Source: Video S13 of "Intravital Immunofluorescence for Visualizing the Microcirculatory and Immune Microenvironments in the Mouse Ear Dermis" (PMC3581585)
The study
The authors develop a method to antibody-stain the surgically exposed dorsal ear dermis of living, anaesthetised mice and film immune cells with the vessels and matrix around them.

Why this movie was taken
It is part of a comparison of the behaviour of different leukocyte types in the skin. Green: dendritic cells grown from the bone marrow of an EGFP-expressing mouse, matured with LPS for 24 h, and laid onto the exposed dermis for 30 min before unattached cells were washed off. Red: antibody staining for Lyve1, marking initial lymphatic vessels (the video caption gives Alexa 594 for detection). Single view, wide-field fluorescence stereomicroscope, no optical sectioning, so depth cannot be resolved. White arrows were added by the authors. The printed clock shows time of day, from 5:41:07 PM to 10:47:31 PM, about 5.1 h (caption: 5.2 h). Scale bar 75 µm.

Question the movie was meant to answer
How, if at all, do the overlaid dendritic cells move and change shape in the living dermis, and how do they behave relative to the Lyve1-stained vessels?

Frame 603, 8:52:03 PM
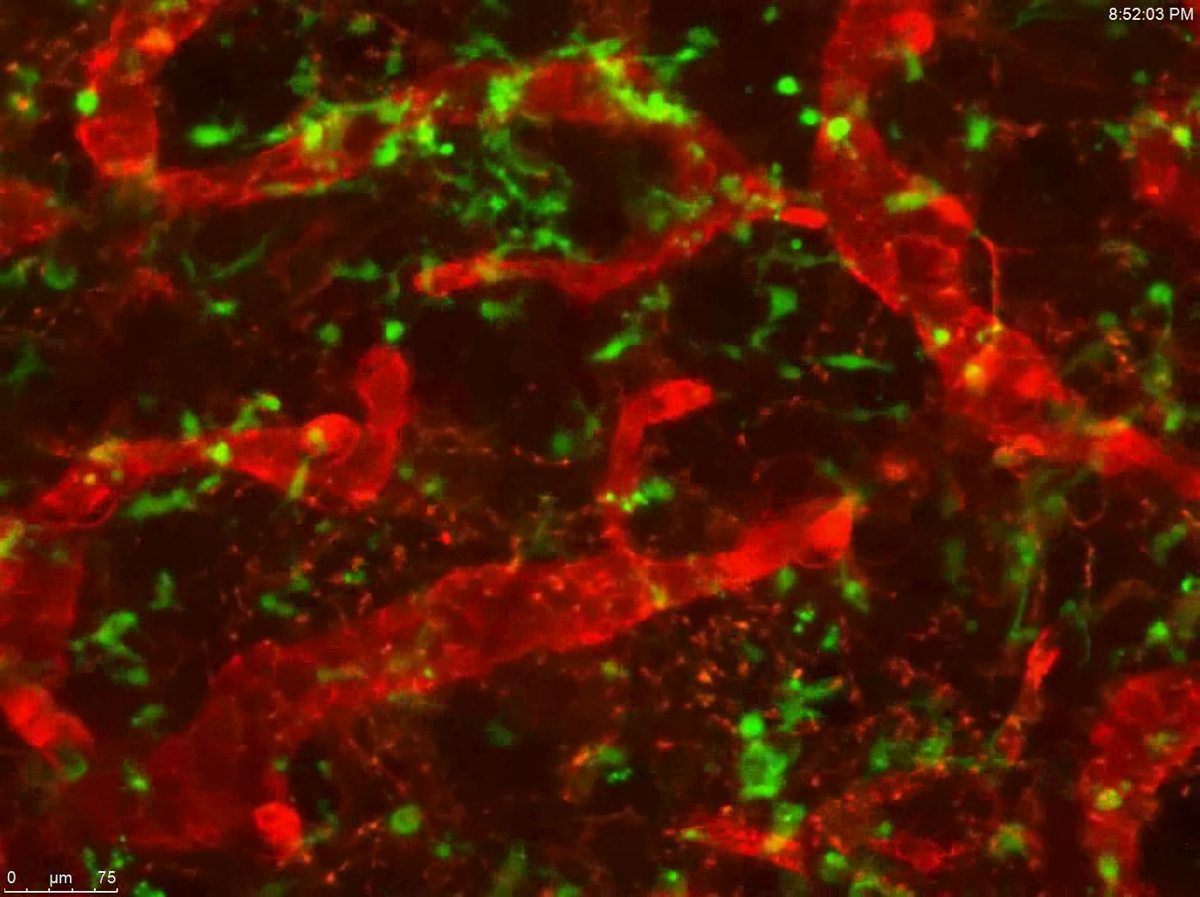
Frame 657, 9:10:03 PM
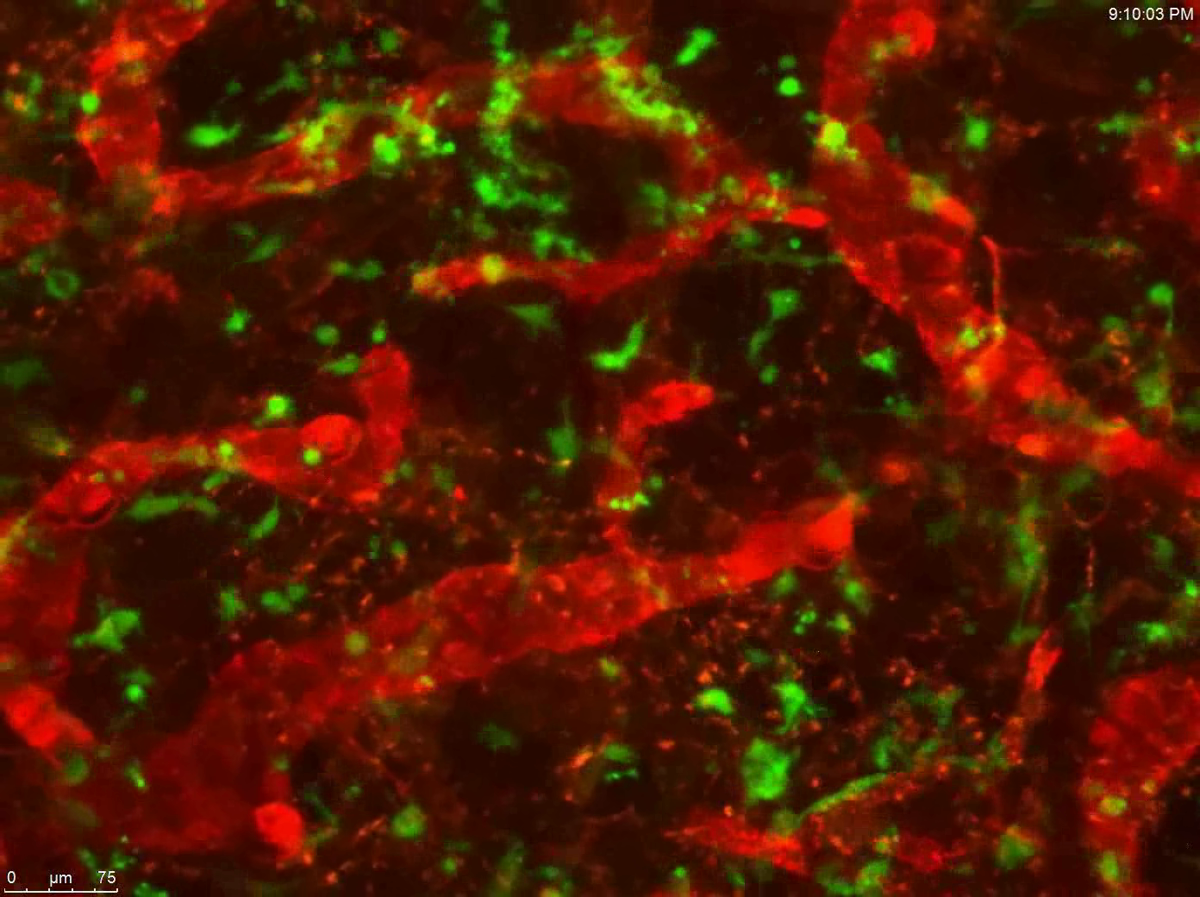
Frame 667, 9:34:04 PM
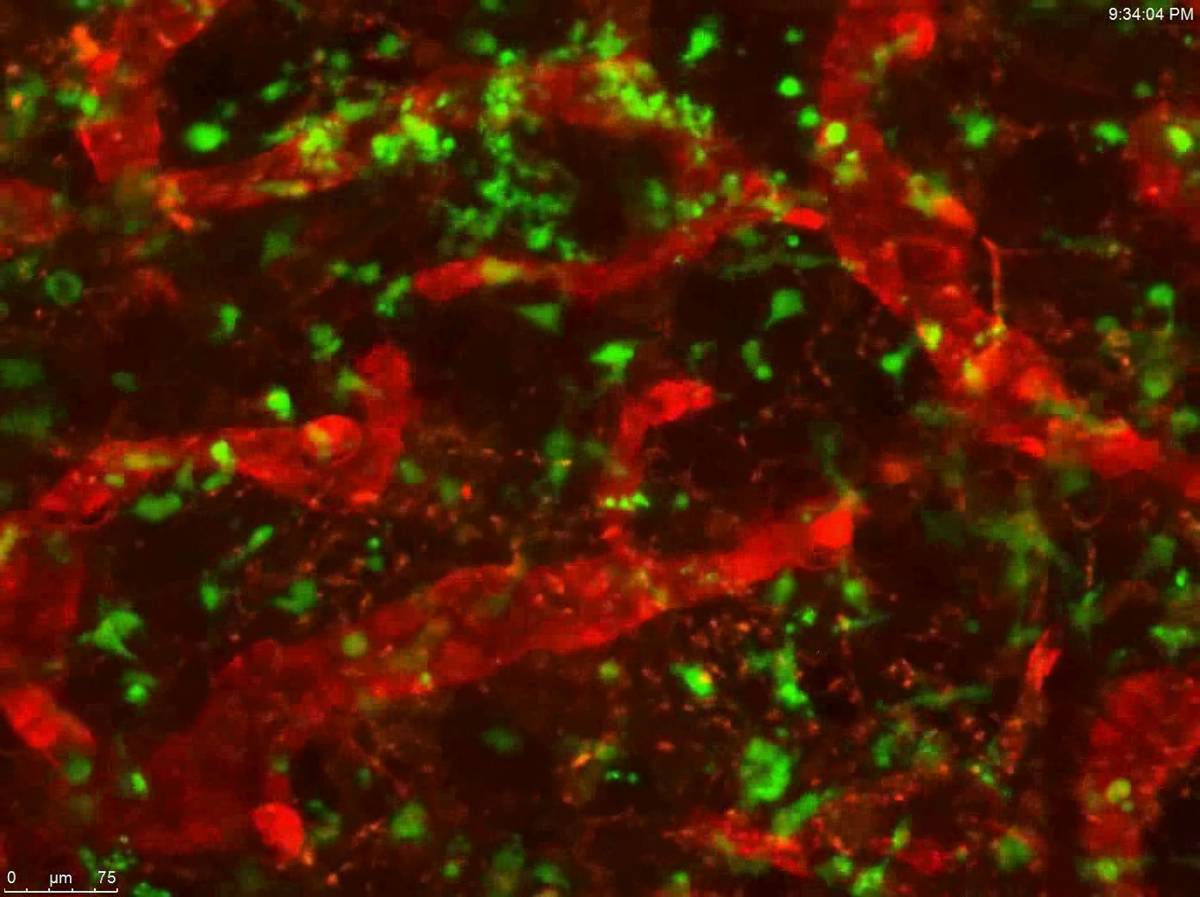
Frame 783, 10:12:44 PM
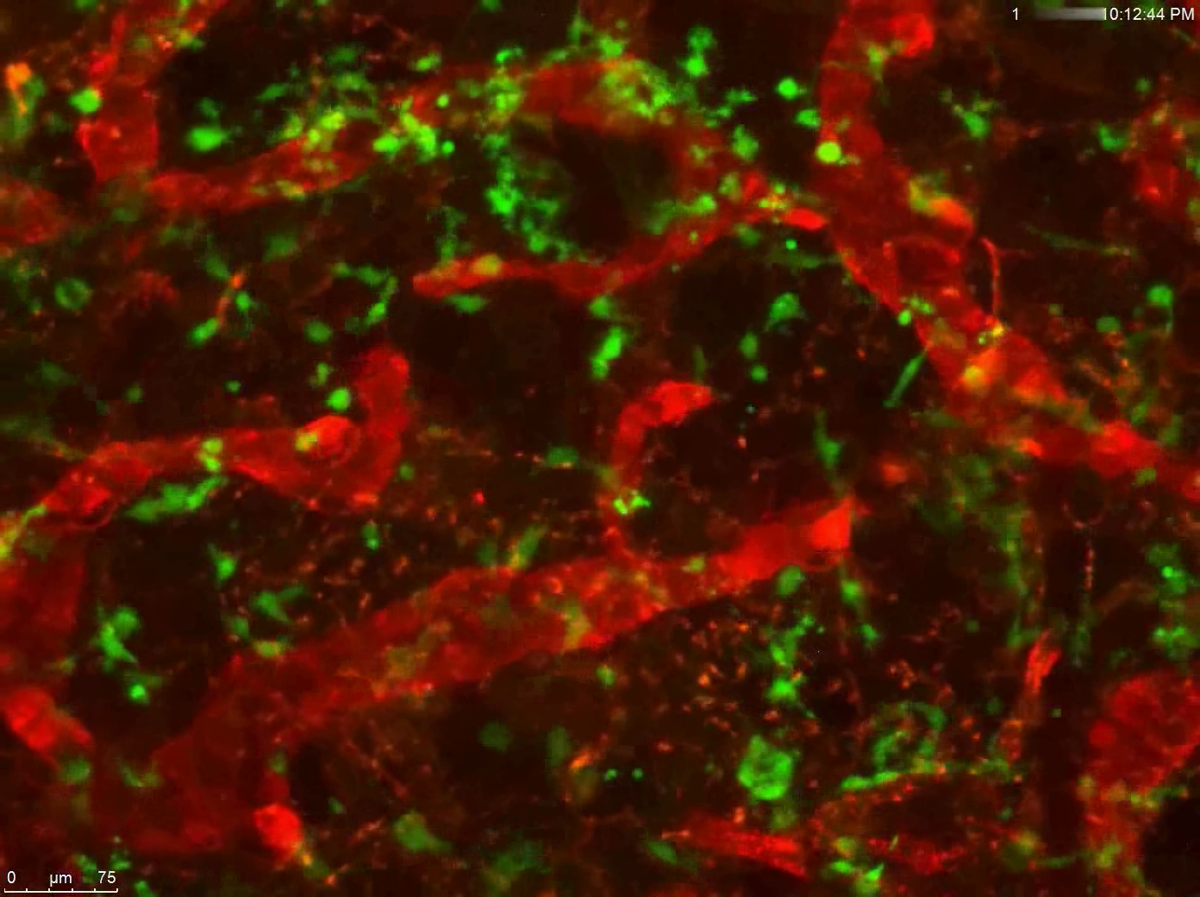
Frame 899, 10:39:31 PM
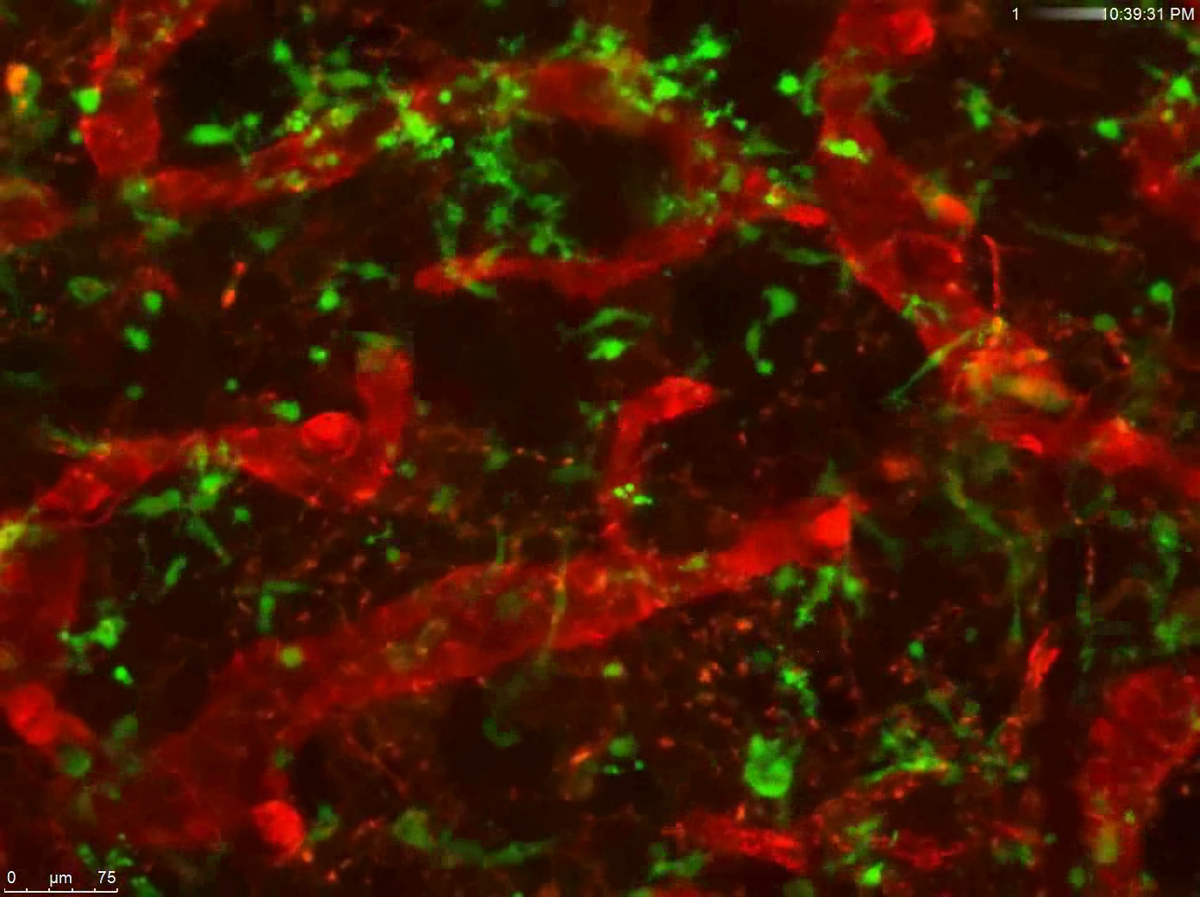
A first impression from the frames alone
The same short route across the lymphatic is used again and again in both directions. Seen: EGFP bodies repeatedly go from the outer margin over the bulge to the far edge and back, ending with a crossing of about 48 µm in just over 3 min. Dimming occurs mainly over the bulge. Inference: a fixed track exists there, such as a fibre, a gap in the basement membrane or a local adhesive patch, or one cell is patrolling. Persistent chemokine-driven entry would not predict repeated reversal.

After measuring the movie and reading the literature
One immune cell keeps revisiting a lymphatic bulge
At one site in one mouse, a single added dendritic cell made six trips in under an hour, three out and three back, between a spot just outside a lymphatic vessel and the middle of that vessel, with similar but less certain trips in the hour before.

The tests that would show a physical track (matrix label, optical sections, a second mouse) cannot be run, and one that could be run went against it. After drift correction, the line the cell follows carries 0 end-to-end trips in frames 253-527, 1 in 529-761 and 6 in 763-923. The repetition is mainly a late event at one site.

What is seen is still striking. A dendritic cell leaves a spot just outside the upper-left margin of the left lymphatic, passes the left flank of the round bulge, turns near mid-vessel and returns. I counted 11 traversals of 30-42 µm between frames 593 and 919. Six, three each way, belong to one body followed without an ambiguous link. The other five lie wholly or partly in a period when neighbours touch or approach it, and one of these falls in a recording gap; 13 of 194 links there are ambiguous. The field is steady and no frames are replayed. The final trip, 49 µm in 200 s, matches the first reader's figure.

Within this movie the site stands out: 7 trips on this line, and none of 2,469 distant random lines above 3, although most of those lines carry no traffic and the site was chosen before testing. The movement is much more compact than shuffled steps, but no more elongated.

Three details do not hold. The cell does not cross the lymphatic; it turns mid-vessel. Dimming is only about 10% in peak green without consistent loss of total green, so the yellow is mainly overlay. The printed clock is wrong in three runs, including 815-847.

Is the route fixed? Paths are narrowest at the outer margin, but their angular spread is similar at every distance, as expected for departures from one perch. Against that, the late spread on the vessel stays at 3.6-3.8 µm, which a corridor would also give, on 7-8 crossings. I judge one cell patrolling a small territory more likely than a lane. The cause and the cell's depth are untested.

Figure 8 shows tracks for the first 3 h and not this behaviour; the text mentions patrolling only in general. Hours of patrolling by transferred dendritic cells inside ear lymphatic capillaries is known (PMC6440485). What remains new is one cell's repeated margin-to-vessel trips, with no confirmed repeat in the two other movies scanned.

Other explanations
Fixed lane, fibre or gap (about 10%). For: late corridor spread of 3.6-3.8 µm; an earlier body also left by the same upper-left margin at 481-489 (by eye). Against: the line scores 0 in 253-527 and 1 in 529-761; that earlier body climbed the right side of the bulge first; elongation ordinary; no matrix label.
Several cells alternating (about 7%). For: two or three bodies touch or approach at 567-593, 711-731 and 749-759; 13 ambiguous links. Against: none of those links is after 755, and six traversals follow.
Repeated entry into and exit from the lumen (about 4%). For: initial lymphatics have flap openings (review). Against: integrated green unchanged; no clear arrest-and-squeeze at each passage (by eye); depth untested.
Chance persistence of an ordinary motile cell, picked out because the whole field was searched (about 3% as the full account). Against; but n is one site.
Drift or replayed frames (<1%). Against: checks.

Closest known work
Nearest, PMC6440485 (opened): transferred LPS-matured dendritic cells in mouse ear skin arrest and patrol inside lymphatic capillaries. Same cell type, organ and patrolling; differs in being intraluminal. Left as new: one cell's repeated margin-to-vessel trips at one place, seen without depth.
PMC8161367 (opened): review; patrolling for hours, only about 20% of net movement downstream, fenestrated basement membrane and flaps.
PMC11294460 (opened): entry preferred at lymphatic multicellular junctions; entry sites, not shuttling.
PMC8008951 (opened): hyaluronan/CD44-LYVE-1 docking; a possible adhesive cause, not tested here.
PMC7946817, PMC12839967 (abstracts only): CCL21 gradients around lymphatics. Preformed portals (Pflicke and Sixt 2009) are only cited in a check, not opened.

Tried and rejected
Drift or replayed frames as cause: rejected. Printed clock as true time in the fast-stamp runs: rejected. Automatic tracking for control cells: uninformative, since long tracks were all slow cells and it missed the visible shuttler; replaced by line scans that do find the site. Same line used throughout: rejected, 0 in 253-527 and 1 in 529-761 after drift correction (it replaces the uncorrected scan). Narrow margin as proof of a gate: rejected, angular spread is similar at all distances. Dimming as a depth signal: rejected. High-scoring lines in S5 and S14: viewed and rejected.

